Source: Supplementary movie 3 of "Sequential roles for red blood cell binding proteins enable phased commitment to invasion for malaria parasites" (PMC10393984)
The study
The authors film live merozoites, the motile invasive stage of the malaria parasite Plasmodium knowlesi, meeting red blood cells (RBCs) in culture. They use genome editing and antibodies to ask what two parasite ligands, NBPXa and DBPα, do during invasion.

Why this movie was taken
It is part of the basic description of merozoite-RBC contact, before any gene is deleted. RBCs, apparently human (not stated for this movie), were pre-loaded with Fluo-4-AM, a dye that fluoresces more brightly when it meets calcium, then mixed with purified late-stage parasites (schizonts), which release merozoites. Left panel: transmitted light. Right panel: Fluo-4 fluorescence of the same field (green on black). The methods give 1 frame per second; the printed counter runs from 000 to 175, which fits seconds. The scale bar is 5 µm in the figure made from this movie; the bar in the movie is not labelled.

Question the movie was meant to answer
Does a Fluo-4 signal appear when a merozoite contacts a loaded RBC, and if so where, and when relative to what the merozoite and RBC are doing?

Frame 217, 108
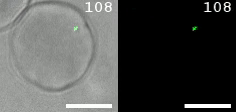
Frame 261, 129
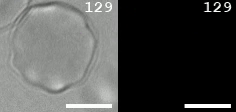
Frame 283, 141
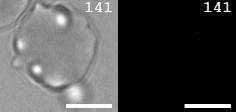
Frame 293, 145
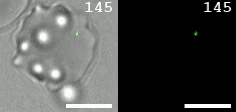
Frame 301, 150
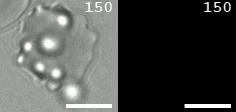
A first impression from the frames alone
A dark notch returns at the entry site long after apparent resealing and lasts until crenation. Seen: the entry pit at 054-059 smooths by about 063. From about 099 a short dark tick sharpens at nearly the same point on the rim, within about 0.4 µm if the bar is 5 µm. It is recognisable at 105, 108, 114, 124, 129, 141, 145 and 150, while other parts of the rim change shape. The late fold and ragged ridge develop on this same side. Inference: a local membrane or skeletal scar, retained junction material, or an unsevered neck between vacuole and RBC surface may remain at the entry pore. If so, smoothing at 063 did not mark complete repair. A focus change could instead hide and then reveal one small pucker.

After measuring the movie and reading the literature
Malaria entry point leaves a lingering mark
In one filmed red blood cell, the spot where a malaria parasite entered kept a tiny dark mark for about 95 seconds after the entry pit closed, until the cell crumpled; the two other filmed invasions that allowed a limited check did not show it.

Limits first. This is one cell. Two other filmed invasions allowed a limited check and neither showed a lasting mark (0 of 2). The tests that would tell what the mark is (membrane label, z-stack, tagged junction protein, outside dye) cannot be run on this movie.

A Plasmodium knowlesi merozoite enters a red blood cell side-on, so the lips of the entry pit can be followed along the rim. The first reader thought the pit smoothed by 63 s and that a dark notch returned at about 99 s.

I fitted a circle to the cell in each of the 176 independent frames (the 352 are stored in pairs) and unrolled the rim. The two dark lips meet at about 55 s. From that point one dark tick continues until the cell crenates at about 152 s, staying within about 0.4 um up to 135 s. Its contrast falls to a minimum at 70-80 s and then rises, which is why stills suggested disappearance and return. At the minimum it is close to noise in single frames, about 17% of which pick another place, but three-frame averages pick this site every time on the searched stretch of rim. No such mark stood out there before the merozoite attached.

So in this cell the mark persists rather than returns. Several measurements temper that. Contact with a neighbouring cell, outside the searched stretch, gives an equally dark mark. After about 136 s other marks are as strong. The rim grows fainter and double, and a feature far from the entry site strengthens in parallel, so the late sharpening is probably focus or early shape change.

What is seen is a dark, slightly inset spot where the lips met. That it is a pucker or membrane-skeleton remnant is inference. An open neck or retained junction is untested; the Fluo-4 spot lies more than a micrometre inside and its angle does not follow the tick.

In movie 9 the same measurement sees the lips meet but no lasting tick, with weak rim contrast. In movie 5 a kink beside the new vacuole goes within about ten seconds, but the cell turns. Movies 1, 4 and 10 cannot test it.

Fig. 1d, made from this movie, stops at 20 s, and the text and supplement passages read do not mention the mark. The nearest idea in print is a hypothetical junction plug left at the entry orifice, proposed without data. What is left as new is one timed sighting, a modest lead.

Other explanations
(1) Focus or contour change alone: the rim dims and doubles and a feature at -74 deg strengthens in parallel, so this probably explains the late increase in contrast. It does not explain why the mark starts where the lips met and is already picked out at 56-100 s. As full explanation about 0.15. (2) Optical shadow or halo of the vacuole just under the rim: the parasite stays in the same sector, so some contribution is possible; the mark is sharp, on the rim, and does not follow the green spot. About 0.12. (3) Pre-existing rim fault: no tick before entry; under 0.03. (4) Compression: duplicates only halve the sample; an unlikely cause of a mark fixed on a tracked cell. Sub-case of the best explanation: unsevered neck or retained junction plug, about 0.1, untested. The Fluo-4 spot lies 10-14 px (about 1.1-1.5 um) inside the rim and its angle does not follow the tick (rho -0.19, p 0.13, n 62). That is weak evidence against a tether, as the spot marks the apex and may spin.

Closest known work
Nearest: PMC7566142 (opened), a hypothesis that the tight junction remains at the passage orifice as a 'plug' of a parasitophorous duct. Same: something stays at the entry point. Differs: P. falciparum, no data, states that it remains to be shown. Left as new: only a direct, timed sighting of a mark at the closed entry point in 1 P. knowlesi-invaded cell; it does not demonstrate a plug. PMC8206130 (passages): lattice light-sheet of P. falciparum entry with a constricted orifice, spinning, sealing and echinocytosis; passages read report no persistent mark. PMC7723409 (passages): SUB2 needed for RBC sealing; a potential sealing defect in EM at 4 h was as frequent in control rings. PMC6033891 (passages): P. knowlesi RON2 ring moves to the posterior in fixed merozoites. PMC4735681 (passages) and PMC4179484 (opened): RBC skeleton responses; no lasting entry mark in what I read. PMC3515438 (P. yoelii time-lapse) found but not opened.

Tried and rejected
'Returns after disappearing': rejected; the kymograph is continuous, with a contrast minimum at 70-80 s where single frames sometimes fail but averages pick the site. 'Sharpening from 099 is specific repair failure': not separable from focus or shape change. Fluo-4 spot following the tick as evidence of a tether: no correlation. 'The late fold grows from the tick': the tick runs into the ragged region at about 152-157 s, but the parasite lies under the same side, so cause cannot be assigned. Movies 4 and 10: shapes too disturbed. Movie 9: lips at about -120 and -142 deg, a trace near -126 by frames 430-450, no consistent peak afterwards; the picture montage failed with a script error, so this rests on the printed profile, the kymograph and coarse frames.

